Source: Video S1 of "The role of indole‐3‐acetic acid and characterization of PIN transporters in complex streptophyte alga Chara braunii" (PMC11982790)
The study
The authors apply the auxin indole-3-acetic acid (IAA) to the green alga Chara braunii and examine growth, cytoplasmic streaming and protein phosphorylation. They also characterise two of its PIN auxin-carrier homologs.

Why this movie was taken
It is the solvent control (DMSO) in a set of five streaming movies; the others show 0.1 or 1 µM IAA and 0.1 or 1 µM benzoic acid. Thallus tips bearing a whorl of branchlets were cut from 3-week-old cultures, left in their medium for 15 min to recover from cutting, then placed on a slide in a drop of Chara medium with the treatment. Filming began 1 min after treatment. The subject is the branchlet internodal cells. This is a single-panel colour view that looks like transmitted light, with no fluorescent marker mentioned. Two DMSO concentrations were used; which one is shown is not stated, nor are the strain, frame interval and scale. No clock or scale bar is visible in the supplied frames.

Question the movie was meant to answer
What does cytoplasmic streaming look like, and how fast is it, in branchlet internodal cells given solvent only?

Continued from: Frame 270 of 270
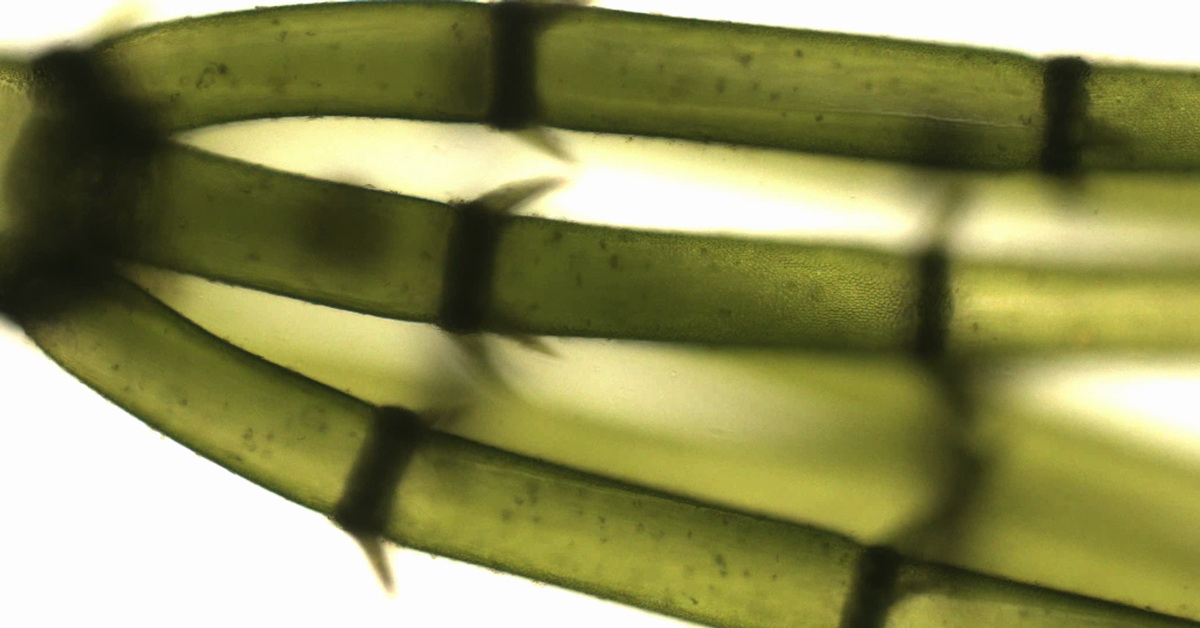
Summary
In characean internodal cells generally, myosin XI moving along cortical actin drags the endoplasm past anchored chloroplasts, up one side and down the other, carrying solutes along cells too long for diffusion. This movie shows that circuit from its first frames. In both cells of the upper and lower branchlets, inclusions move tipward along the outer flank and back along the flank facing the middle branchlet, while walls, nodes and chloroplast grain hold still. Both turns appear in the lower branchlet's second cell: inclusions bunch and cross toward the inner flank at its far node (frames 1 to 75), and a clump crosses the face of its first node (35 to 75) and then runs tipward to the end. The middle branchlet's second cell shows tipward flow only; its return is probably on the unfocused face. No arrest or slowing was seen. Pauses and jumps shared by many specks come from video compression. Elapsed seconds are unknown.

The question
Largely answered. With solvent only, streaming looks like a continuous rotation inside a still cortex. The lower branchlet's clump covers about 0.013 cell diameters per frame, one diameter in roughly 75 frames, at nearly the same rate from frame 100 to 270. Specks nearer the outer flank reach about 0.017. Return flow in the upper branchlet's second cell is about 0.007 beside its pale line and about 0.018 near the inner wall (frames 230 to 270). The middle branchlet's second cell keeps nearly the clump's pace. Speed in micrometres per second needs the scale and frame interval. One movie also cannot show that DMSO has no effect; untreated cells are needed. The 0.1 µM IAA movie shows the same looped pattern, but its speed was not compared here.

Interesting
1. Both cells of the upper and lower branchlets circulate the same way, tipward on the flank facing away from the middle branchlet. At the node between the lower branchlet's two cells, the basal cell's contents cross from outer to inner flank while the next cell's cross from inner to outer. Opposite flow on the two sides of a node, and streaming direction tied to plant development, are described in Characeae (PMC4958633). Confidence is high for the directions, low for any benefit to exchange through plasmodesmata. Dye passage across nodes with streaming on or off would test it.

2. Speed falls smoothly from the flanks to zero at the reversal zone, much like the sigmoidal profile of the *Nitella* vacuole (PMC4690613). Many inclusions may therefore ride vacuolar sap, so the specks chosen would bias a measured streaming speed. Confidence is moderate. Depth-resolved tracking with endoplasm and vacuole labels would separate them.

3. In the upper branchlet's second cell, one speck creeps tipward on the outer side of the pale line, passes across it between about frames 35 and 85, then returns on its inner side. The line is probably the neutral zone, and the speck probably crossed beneath it in the vacuole. The ring-like cluster beside the main-axis node likewise folds, turns and drifts back out, so it is slow cargo in shear and not lodged. Confidence is moderate. Focusing through the cell would tell.

